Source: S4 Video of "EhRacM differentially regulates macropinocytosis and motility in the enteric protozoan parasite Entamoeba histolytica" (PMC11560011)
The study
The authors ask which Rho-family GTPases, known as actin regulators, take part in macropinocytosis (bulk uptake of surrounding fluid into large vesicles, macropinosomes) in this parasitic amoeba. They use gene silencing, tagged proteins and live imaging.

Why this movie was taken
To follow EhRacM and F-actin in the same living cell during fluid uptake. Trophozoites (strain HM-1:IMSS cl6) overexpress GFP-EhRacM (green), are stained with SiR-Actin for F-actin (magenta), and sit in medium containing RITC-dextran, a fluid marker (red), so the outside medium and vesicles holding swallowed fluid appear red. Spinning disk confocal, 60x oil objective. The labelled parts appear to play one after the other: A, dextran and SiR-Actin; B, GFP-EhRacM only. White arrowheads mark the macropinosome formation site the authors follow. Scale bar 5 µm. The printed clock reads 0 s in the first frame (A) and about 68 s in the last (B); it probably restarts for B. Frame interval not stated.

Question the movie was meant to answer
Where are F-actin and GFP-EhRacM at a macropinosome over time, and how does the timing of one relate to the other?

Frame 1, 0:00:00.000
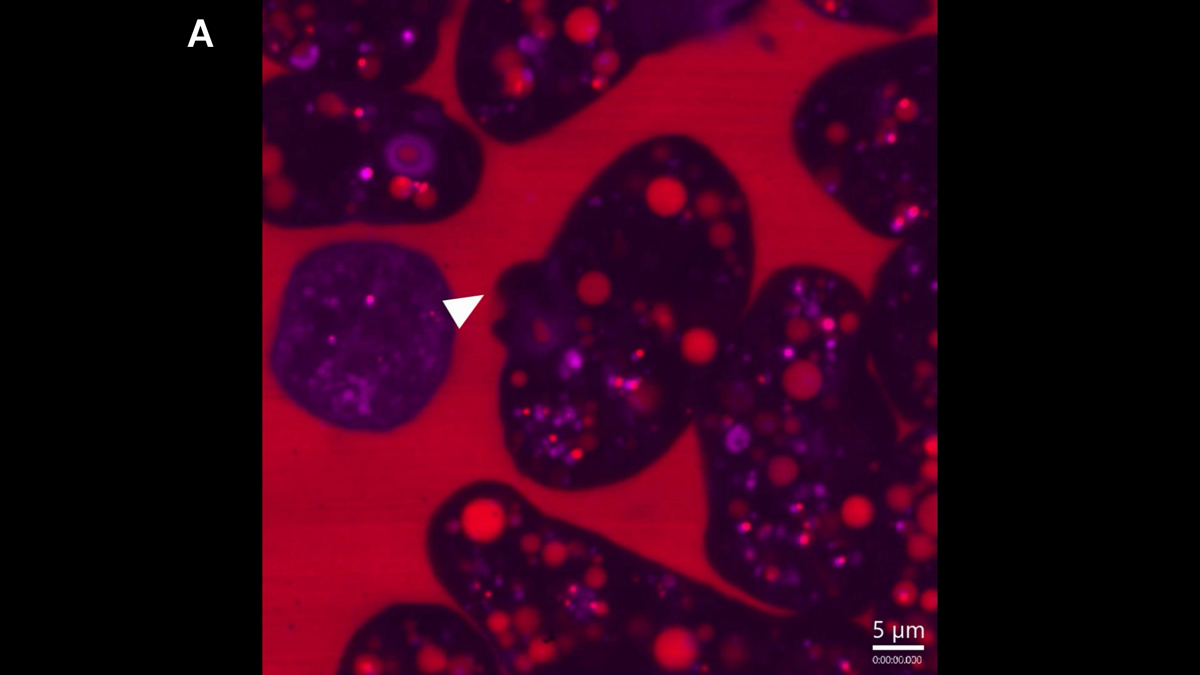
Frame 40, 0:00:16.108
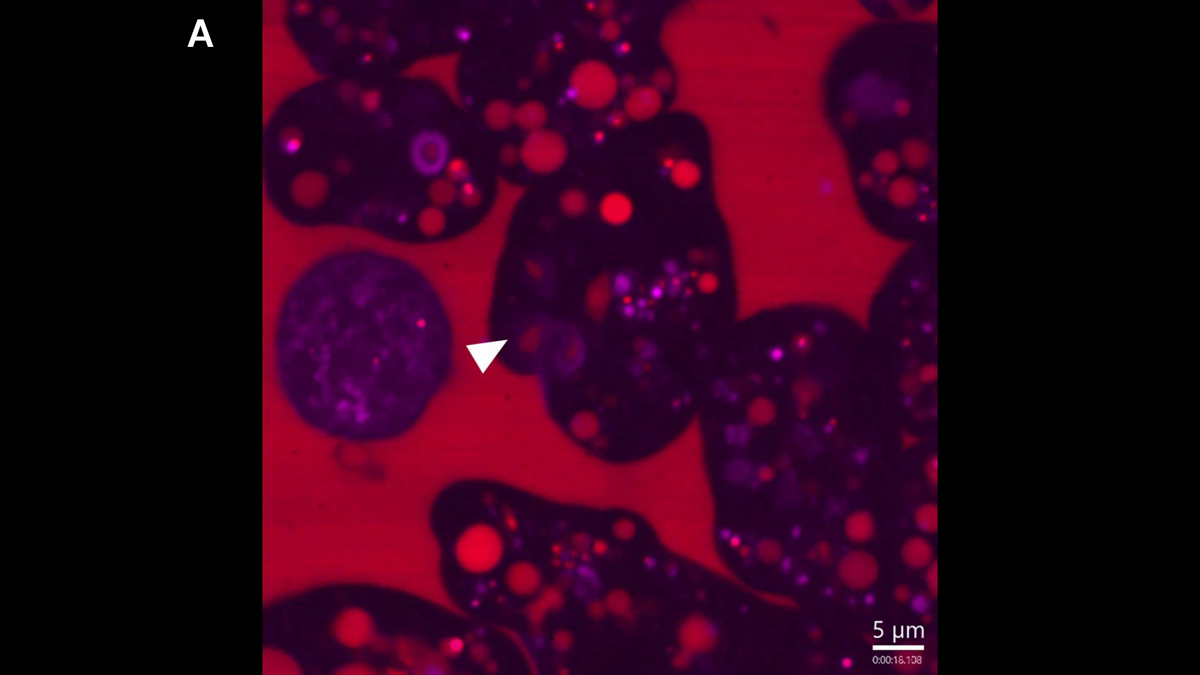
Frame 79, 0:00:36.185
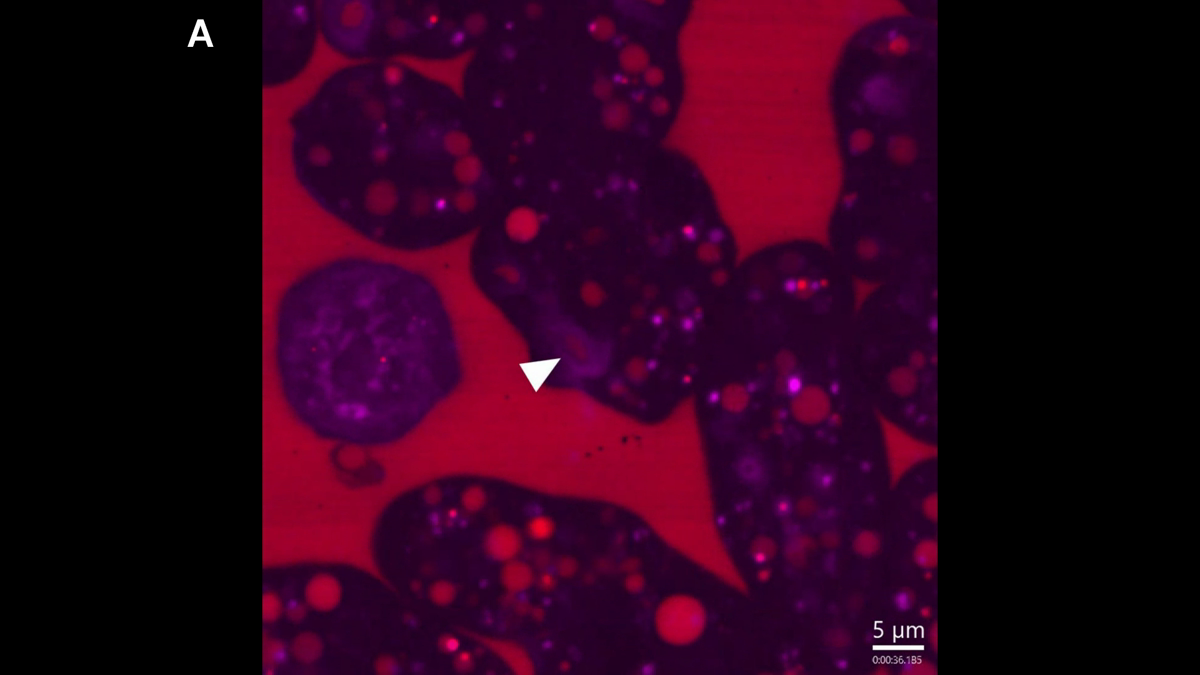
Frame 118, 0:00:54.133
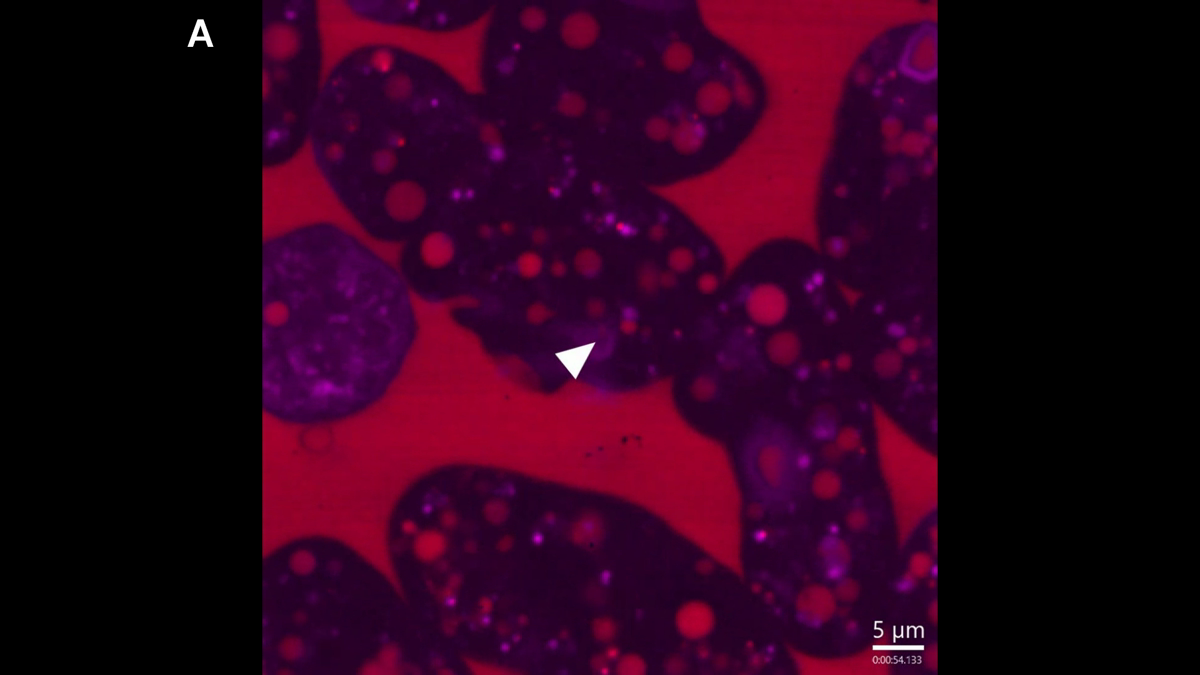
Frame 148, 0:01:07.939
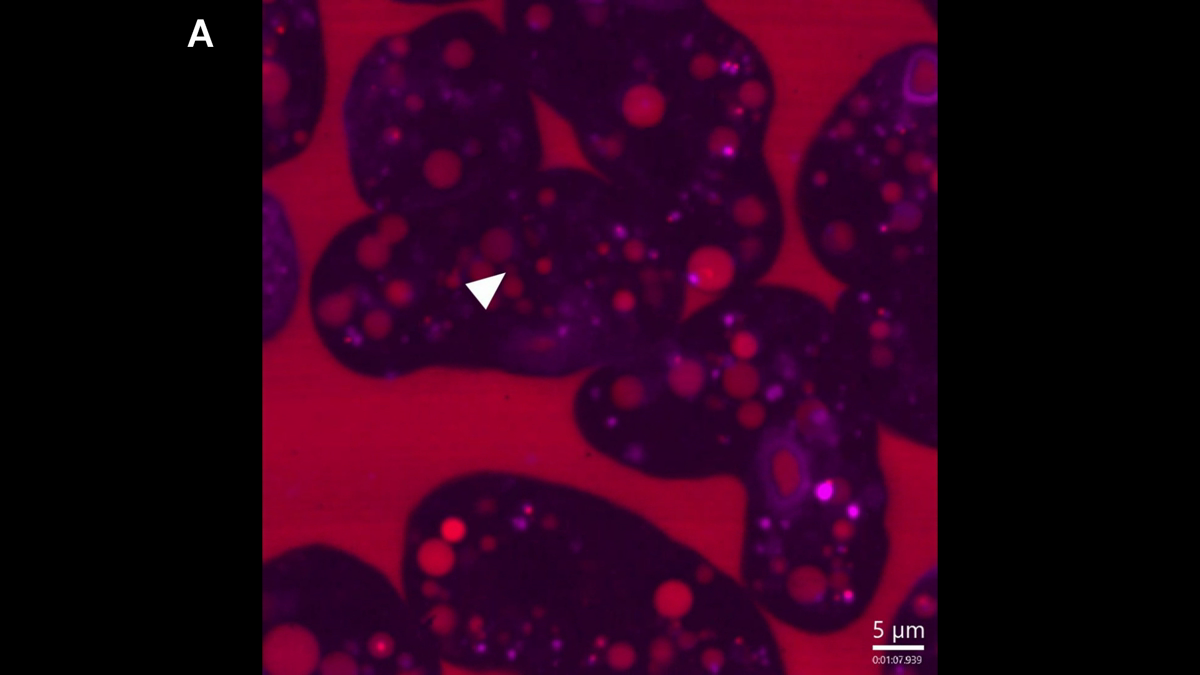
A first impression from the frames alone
Lobes close around medium with very little labelled F-actin; the actin coat rises only after apparent closure. Seen: the lobes are smooth, poor in organelles and nearly free of SiR-Actin while they converge. The pocket looks cut off by about 8 s, and actin rises around it from about 10 s. Established: macropinocytic cups are usually described as actin-driven, and Entamoeba can also protrude by pressure-driven blebs. Inference: some gulps here may be made by bleb-like lobes folding together, with actin serving mainly to process the sealed vesicle. Alternatively, SiR-Actin under-reports young, fast-turning filaments.

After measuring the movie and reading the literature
Amoeba seals its gulp before actin surrounds it
In one filmed amoeba, two of two measured gulps appear to seal, in the filmed plane, behind outer lips with almost no visible actin, and actin then spreads round the vesicle, although some actin already lies on the deep side beforehand.

What makes the lips of this gulp move cannot be decided from this movie: it has one optical plane, one actin dye, no membrane marker and no inhibitor. What can be tested is the order of events in that plane.

The amoeba takes medium between two smooth, vacuole-poor lobes. The first reader said they meet with almost no labelled actin, at about 8 s, and that actin rises afterwards. The timing holds. Cytoplasm first fills the gap at 8.3 s, and the dextran bridge collapses between 6.9 and 9.7 s. Until then the lobes and their edges look like cytoplasm (34-38 against 35), while a nearby coat reads 51-66. Label then climbs on the walls over about 15 s.

The reader left out the pocket floor. From the first frame the inner wall is above background (42-47), continuous with dense actin round an older vacuole. I cannot separate new cup from old coat there.

Two further gulps in the same cell were examined. In one, an actin patch lies below the surface and stays put while a slit deepens toward it from 4.2 to 6.9 s; but the patch does not brighten first, and I did not measure the lips. In the other, the lower-lobe side is at background until the bridge begins to break at 56.9 s, then brightens, while the right wall was labelled a few seconds earlier. So low lip label holds in two of two events measured, and early deep-side actin in three of three, only one of them clear of an older coat.

Some measurements weaken the coat story. Cytoplasm rises from 35 to 41 by 22-24 s, a neighbouring strip of cell edge brightens, and in the third event one wall dims at closure. Focus may contribute.

The inference that bleb-like lobes make the gulp is not supported. Ordinary edges are faintly labelled too, so a rim-free lobe says little. The paper's fixed cells show a dense phalloidin cup, a second live cell shows actin at an open pocket, and elsewhere tagged actin precedes deformation and an Arp2/3 inhibitor reduces macropinosomes.

Fig 8 uses this movie but plots only GFP and times only the loss of the coat. Compared with the nearest study, PMC5986921, what remains is low lip label in two events of one cell, with the coat completed after in-plane sealing. I read it as an ordinary actin cup with poorly stained lips.

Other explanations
1. Bleb-like lobes make the gulp and actin only processes it. For: smooth lobes with no SiR rim; a linear actin streak at the lobe base resembling an abandoned cortex. Against: deep-side actin precedes closure; no myosin, pressure or membrane data. Faint label at ordinary edges makes a rim-free lobe weak evidence. About 12%.
2. SiR-Actin misses lip actin, so the lips are in fact actin-rich. For: dense cups by phalloidin. Against: SiR-Actin matches phalloidin, but only in fixed cells. About 14% as the main cause; may contribute to the best explanation.
3. Focus: the dense cup lies out of plane and comes into it. For: cytoplasm (35 to 41) and a neighbouring body edge brighten too; axial overlap. Against: cytoplasm is only 35 to 37 up to 15 s while the walls already rise, and the older coat is visible throughout. About 12% as the main cause.
4. Bleaching or display scaling: unlikely, since the local rise exceeds the background rise.

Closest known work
Nearest: PMC5986921 (opened, text only), E. histolytica actin-HaloTag. Same: actin at the cup in under 9 s, then internalised macropinosomes entirely covered, turnover 50-60 s. Differs: actin gathers at the cortex before deformation; no actin-poor lips in the passages read. What is left: lips at background in 2 events of 1 cell, with the in-plane order of sealing and coating.
PMC13327543 (opened, text passages; its SiR-Actin Fig 7 not viewed): F-actin on the forming cup, then on the macropinosome for about 1 min.
PMC7614961 (opened): Dictyostelium cups have F-actin from lip to base and close at lip or base. Differs: lips look unlabelled here.
PMC3009604 (not opened): bleb-associated macropinocytosis in virus entry, a lead only.

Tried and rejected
Repeated or spliced frames: triplicated but regular. Dextran bleed into blue: medium about 36-44 against cytoplasm 34-36, too small to make the coat. The dextran closure measure failed at 8.3 s because of the arrow, so GFP was used. The first event 3 sheet missed the pocket and was redone. Two scripts crashed. My first version counted low lips in '2 of 3' events and said background was nearly flat; corrected here, since event 2 lips were never measured and cytoplasm reaches 41 by 22-24 s. Other cells in the field were not scored.

